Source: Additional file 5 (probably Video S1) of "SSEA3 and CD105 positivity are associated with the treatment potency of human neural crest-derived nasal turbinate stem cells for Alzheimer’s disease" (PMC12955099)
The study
The authors test stem cells from human nasal turbinate tissue in an Alzheimer's mouse model and in cerebral organoids, which are brain-like cell aggregates grown from induced pluripotent stem cells of Alzheimer's patients or non-Alzheimer controls. Organoids were cultured for 5–6 days in a Transwell with or without stem cells in the upper chamber.

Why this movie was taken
It is one of six raw time-lapse recordings comparing a control and a patient organoid line, each alone or with one of two stem cell preparations. This one is patient line AD-CO#1 (female donor aged 76, APOE3/E4), mock-treated: same medium and Transwell, no stem cells. Organoids of about 40 days were loaded with Fluo-4 AM (green, brighter when intracellular calcium rises) and imaged live on a confocal microscope at 37 °C. Single panel, 60 frames, 512 × 512 pixels. Frame interval and scale are not given.

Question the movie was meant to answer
Does the Fluo-4 signal in this organoid change over time without stimulation, and if so where, how often and by how much?

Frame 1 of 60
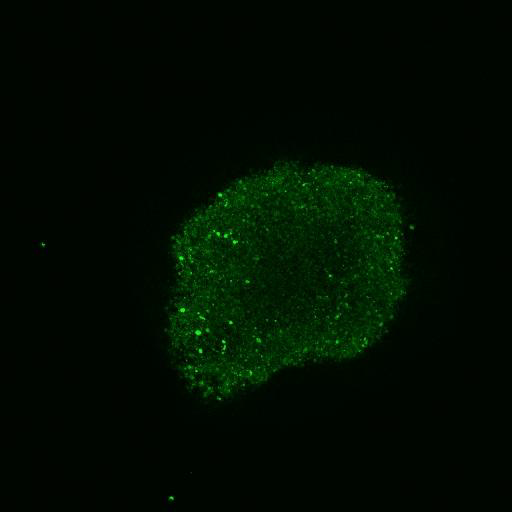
This patient-derived organoid is a ball of developing brain-like tissue. At about 40 days, such organoids usually hold neural progenitors, often arranged in rosettes, and young neurons that are only beginning to form synapses; Fluo-4 does not tell these apart. Esterases inside living cells cleave the AM ester and trap the dye, which brightens when calcium binds. In neurons, calcium rises within a fraction of a second as action potentials open voltage-gated channels, and pumps clear it over about a second or more. Progenitors and glia can make slower rises by releasing calcium from the endoplasmic reticulum. Some other Alzheimer's models show hyperexcitability or leaky stores, so the recording asks what this tissue does unstimulated and without stem cells.

At the start, most cells show low, fairly even Fluo-4 signal, while a scattered minority, roughly cell-body sized and commonest along one flank, are much brighter. These may be cells caught mid-transient, cells with lasting high calcium, or damaged cells; only their change over time can separate these. The dimmer interior probably reflects poor dye penetration and light loss at depth, so it cannot be read as quieter tissue. One frame gives a resting map, not yet any activity.

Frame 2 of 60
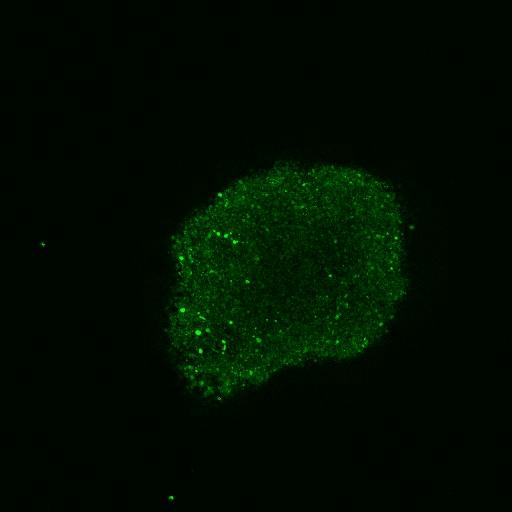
The organoid's cells hold their calcium essentially steady over this one interval. The brightest Fluo-4 cells along the flank, including the short row near the edge and the cluster lower on the same side, keep their places and nearly the same brightness, and no dim cell clearly lights up. The fine grain of the dimmer tissue differs slightly, but no more than noise and compression would produce.

A neuron firing a single brief burst should begin to fade as its pumps and exchangers clear calcium, so many bright cells all staying bright leans slightly toward lasting high calcium, heavier dye loading or damage. It cannot settle the matter, because the frame interval is unknown: if it is well under a second, a transient would hardly have decayed, and if it is many seconds, brief events could fall between frames. There is also no wave or shared rise across neighbouring cells in this step.

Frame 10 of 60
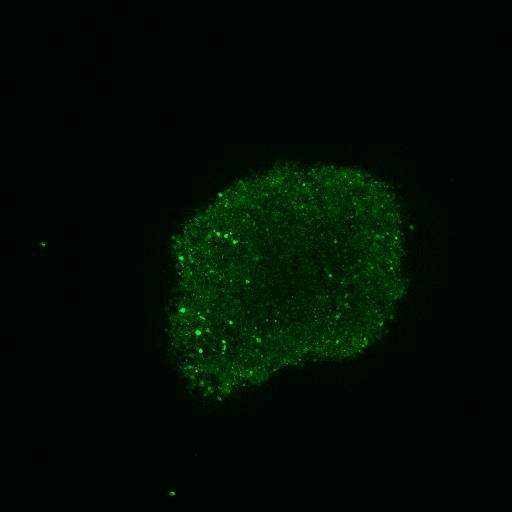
The organoid's cells stay mostly at rest, with one possible small calcium rise. A dim cell partway between the bright flank and the centre brightens by about a third over frames 3 to 5 and is still slightly raised at frame 10, while the tissue around it does not change. A quick rise with a slower fall fits calcium entry or store release followed by clearance, but the event is close to the noise.

The row of bright cells near the edge and the cluster lower on that flank stay lit throughout these eight steps, without the rise and fall of a transient. This strengthens the reading that they hold a lasting Fluo-4 signal, from sustained high calcium, heavier dye loading or damage. Repeated firing could also hold calcium up if pumps had no time to clear it, but so many cells staying this even makes that less likely.

No wave or shared flash crosses the tissue, so there is no sign of a synchronised network at this sampling. Only the outermost layer dims, by about 5%, while the interior holds level. Bleaching should reach the interior too, so dye loss from surface cells or slight movement of the edge fits better.

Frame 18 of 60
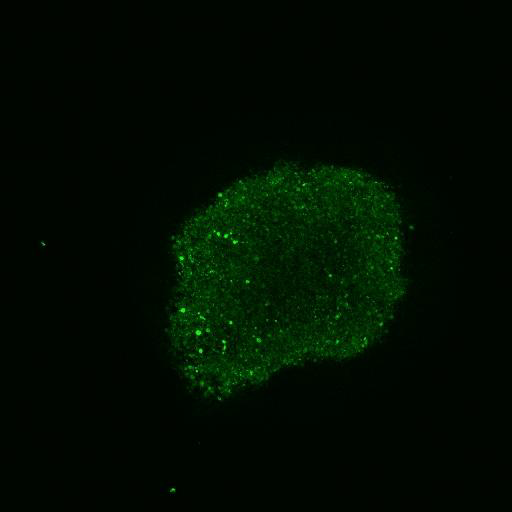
Three separate cells now raise their calcium while most of the organoid stays flat. A cell near the rim, well away from the bright flank, climbs steadily from about frame 11 to roughly two-thirds above its resting Fluo-4 signal and is still rising. A small dim cell beside the lower bright cluster brightens over frames 13 to 16 by almost half and is already falling at frame 18. A cell in the dim interior, between that cluster and the centre, is flat until frame 16, then steps up at frame 17 and is more than half above rest at frame 18.

Their surroundings hold level and the organoid keeps its place, so neither a shared focus shift nor tissue movement explains the rises. They begin at different times in cells that are not neighbours, which points to independent events rather than spread through synapses or gap junctions. The different speeds suggest more than one process: quick entry or release that pumps clear in the smallest cell, and slower release or sustained entry in the rim cell. In embryonic cortex, progenitors make such transients by store release without electrical activity (PMC4877528), so a rise alone does not identify a neuron.

The flank's bright cells stay lit and steady, which further weakens the idea that they were caught mid-transient. A viability dye, or a response to depolarisation, would help separate healthy from dying or heavily loaded cells.

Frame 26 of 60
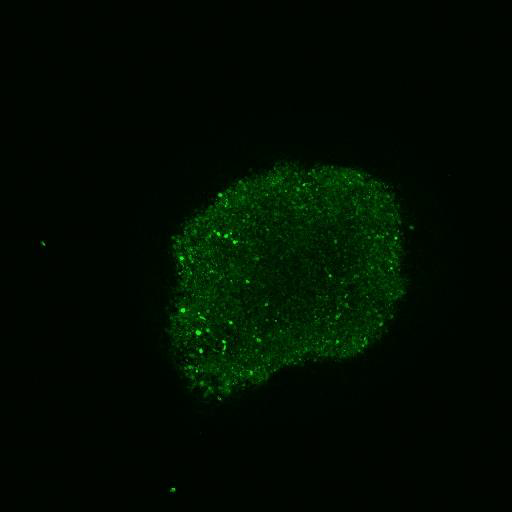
The interior cell between the lower bright cluster and the centre keeps loading calcium: its Fluo-4 signal, already up at frame 18, climbs more slowly to about 2.3 times rest by frame 26. The rim cell away from the flank also continues, to nearly 1.9 times rest, and its rise is flattening. A fast step followed by slow filling suggests release or entry that outlasts its trigger and outpaces the pumps. A small cell settling into the optical section could look similar, but the interior cell's surroundings do not change and its spot stays fixed.

Smaller events accompany them. The small cell beside the lower cluster falls back toward rest. A cell just outside the bright row flashes from about frame 24 to a peak near frame 26, roughly a third above rest. Farther in from the rim cell, a faint spot rises by about the same amount over frames 18 to 26. These responders are scattered, start at different times and recruit no visible neighbours, so activity here is sparse and cell by cell.

The bright flank cells remain steady. Fluo-4 AM tends to load glia best, and in brain slices evoked neuronal signals reached only 1–3% (PMC11727817). Changes that small would be lost in the flicker here, so the visible rises may favour glia-like cells or progenitors over neurons.

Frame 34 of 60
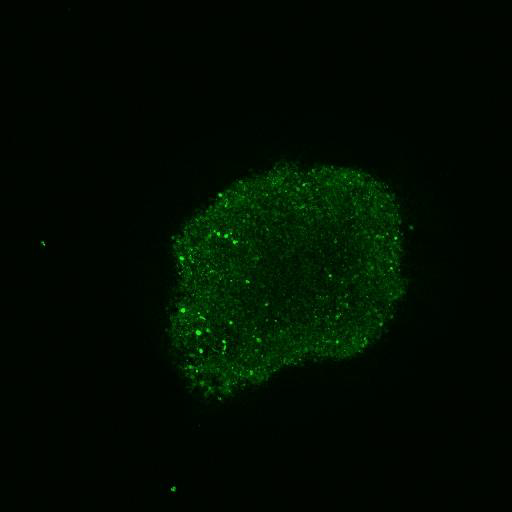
The interior cell holds its calcium on a plateau: its Fluo-4 signal peaks near frame 30 at about 2.4 times rest and has barely fallen by frame 34. The rim cell behaves differently. It peaks near frame 27 at about 1.9 times rest and is now coming down, with roughly a third of its rise already cleared. Both started within a few frames of each other, so their different declines suggest that each cell sets its own balance between calcium supply and removal.

A plateau this long makes a brief neuronal burst unlikely unless the frames are very closely spaced. Sustained store-operated entry, repeated release or early loss of calcium control in a stressed cell would fit better. In striatal slices, single store-driven events lasted up to about 200 s in both neurons and astrocytes (PMC3893197), so duration alone does not name the cell type.

The cell outside the bright row is back at rest by about frame 34, which makes its flash a complete, shorter transient. The flank's bright cells remain lit. The interior tissue keeps its brightness and only the outer rim loses a little more, so the rim cell's fall is not part of a general fading.

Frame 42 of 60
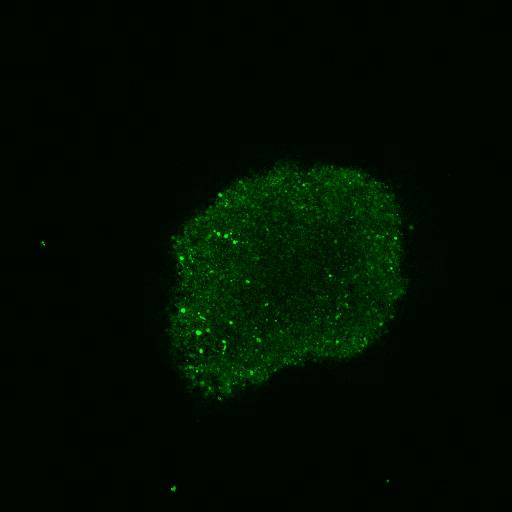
The rim cell is clearing its calcium while the interior cell still holds most of its rise. The rim cell's Fluo-4 signal falls from about two-thirds to less than a third above rest between frames 34 and 42. The interior cell only begins to slip, staying more than twice as bright as at rest. A slow climb, rounded peak and slow fall in the rim cell, with bright cells close by holding steady, fits a slow calcium transient better than bleaching or focus drift. The interior cell's slower decline fits calcium entry or release that has not yet stopped.

In the dim core, another small spot steps up by about a third near frame 36 and stays raised at frame 42. It is faint and alone, so it could be a weak calcium plateau or a small body entering the optical section.

The flank's bright cells stay lit, and no wave or coordinated flash appears. A small fluorescent particle, probably a loose cell or fragment, drifts through the medium outside the organoid. Its steady displacement marks it as transport, not calcium signalling.

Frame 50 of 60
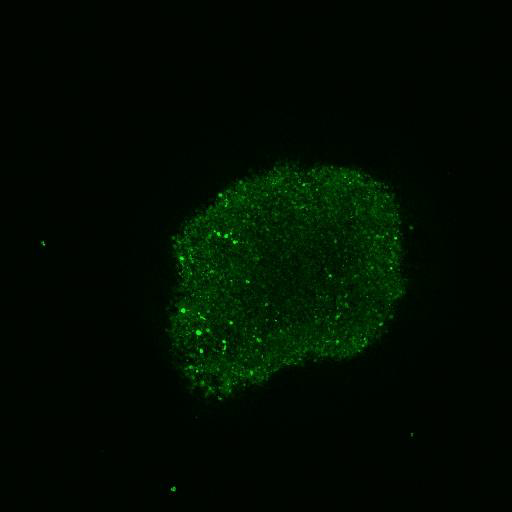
The rim cell nearly completes its slow calcium transient, returning to within about 13% of its resting Fluo-4 signal by frame 50. The interior cell declines much more slowly: it is still about twice its resting brightness and more than twice as bright as the tissue around it. Neither shows a second peak, so nothing here points to repeated firing. The faint core spot that stepped up near frame 36 falls back by about frame 46, which makes it resemble a short plateau rather than a body that settled in place.

Bleaching is a poor explanation for these falls. The dim interior tissue keeps its brightness, bodies lying in the medium keep theirs, and steadily bright cells elsewhere change by only a few percent. Each responding cell declines on its own schedule, as expected if each clears calcium at its own rate, though dye leakage or a small shift in depth of one cell could contribute.

The brightest flank cells remain steady. No wave or shared flash crosses the tissue. The loose particle keeps drifting through the medium while the organoid stays in place.

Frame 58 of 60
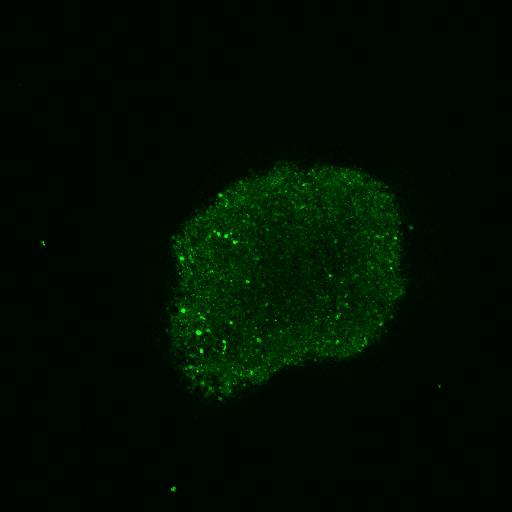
The interior cell keeps lowering its calcium signal, from about 2.1 to 1.8 times rest between frames 50 and 58, and the rim cell is close to baseline. Long after its peak the interior cell has still not recovered, so its pumps are either outmatched by continuing entry or slow to work.

A cell-sized patch at the rim, on the side opposite the bright flank, brightens by about 40% around frame 53 and stays raised to frame 58. An abrupt step in one place fits calcium entering or being released in one cell. Its surroundings are creeping slightly, however, so a cell sliding into the optical section is also possible.

The outermost layer of the organoid loses a little more signal while the interior stays almost level. That pattern fits dye loss at the surface or slight movement of the edge better than uniform bleaching or many cells lowering calcium together. The brightest flank cells remain lit. Two fluorescent bodies resting in the medium also hold their signal while another drifts past, so a lasting Fluo-4 signal need not mean ongoing signalling. Rates still need the frame interval, and this movie alone cannot say whether the sparse activity reflects disease, immaturity, loading or sampling.

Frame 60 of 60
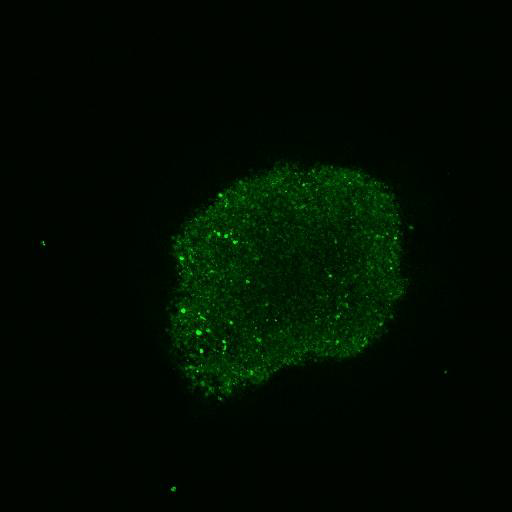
The organoid ends with no new calcium rise in these last two steps. The interior cell still holds about 1.8 times its resting Fluo-4 signal, the rim patch that stepped up near frame 53 is still raised, and the flank's bright cells stay lit. The loose particle continues to drift through the medium.

The visible answer to the movie's question is therefore sparse, single-cell activity on a mostly flat tissue. One cell in the interior made a fast-onset rise that had not ended by the last frame. Another near the rim made a complete slow transient lasting about 35 frames. A few scattered cells made smaller rises of about a third to a half, some over within ten frames or so. None clearly repeats or visibly spreads. The bright flank cells, which draw the eye, are the least informative, because they hardly change.

Immature tissue could be this sparse, with store release in progenitors or glia making most of the visible events. Poorly loaded or stressed cells could look similar, and small or fast neuronal signals could be missed. A closing depolarising or ionophore stimulus would have shown how many of the quiet cells and their dye could still respond.

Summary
This patient-derived organoid probably contains progenitors and young neurons, which Fluo-4 cannot tell apart. In such cells, channels and internal stores let calcium rise, and pumps and exchangers clear it. The dye reports calcium together with how much dye each cell holds.

Without stimulation or stem cells, most of the tissue was flat, but scattered single cells changed. An interior cell stepped up at frame 17, peaked near frame 30 at about 2.4 times rest, and was still about 1.8 times rest at frame 60. A cell near the rim rose from about frame 11, peaked near frame 27 at about 1.9 times rest, and was nearly back by frame 46. A few other cells made smaller rises of about a third to a half. A minority of bright cells along one flank stayed lit with little change. No wave or shared flash appeared. The outermost layer lost nearly a fifth of its signal while the interior held within about 1%, which fits dye loss or slight movement at the edge better than uniform bleaching. The organoid held its place, apart from a slight creep near its edges, while loose particles moved through the medium. No times in seconds can be given, because the frame interval is unknown.

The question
The movie answers the question partly. Where: in isolated cells in the interior, near the rim and beside the bright flank, with no visible spread between them. How often: two clear slow events and about half a dozen weaker ones in 60 frames, none clearly repeating, so no frequency per cell can be given. How much: up to about 140% above rest in the interior cell, 90% in the rim cell and about 30 to 45% in the smaller events. Cells entering the optical section remain possible for some rises, especially the late one at the rim. Changes of a few percent would be lost in flicker; in brain slices loaded with this dye, evoked neuronal signals reached only 1–3% (PMC11727817). In the companion recording of the non-Alzheimer line without stem cells, several cells jump up within one or two frames and fall again, so brief events can be seen at the sampling used there. With one organoid in each recording, neither the sparse activity nor its slowness can be attributed to Alzheimer's disease or to the absence of stem cells.

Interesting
1. Persistently bright cells gather along one flank, and those low on that side lie beside dark gaps in the tissue (frames 1 to 60). This could mark local stress or cell loss, a distinct cell type, or uneven loading. The clustering is clear; its cause is not. A viability dye, caspase staining and cell-type markers in the same organoid would test it.

2. The two main events differ in shape: the interior cell switches on abruptly and stays high for over 40 frames, while the rim cell rises and falls slowly. This could reflect sustained entry or failing calcium control in one and a slow store-driven transient in the other. In embryonic cortex, progenitors make store-driven transients without electrical activity (PMC4877528). Confidence that both are calcium is moderate. Timed volume imaging with a ratiometric indicator would exclude focus and dye effects; blocking store release or sodium channels would then separate mechanisms.

3. Fluorescent bodies lie in the medium. One stays in place, another shifts slightly before settling, and smaller ones drift (for example, frames 50 to 60). They may be shed cells, fragments or dye aggregates; shedding itself was not seen. Collecting the medium for nuclear and viability staining would identify them, and counts across conditions would show whether loss differs.

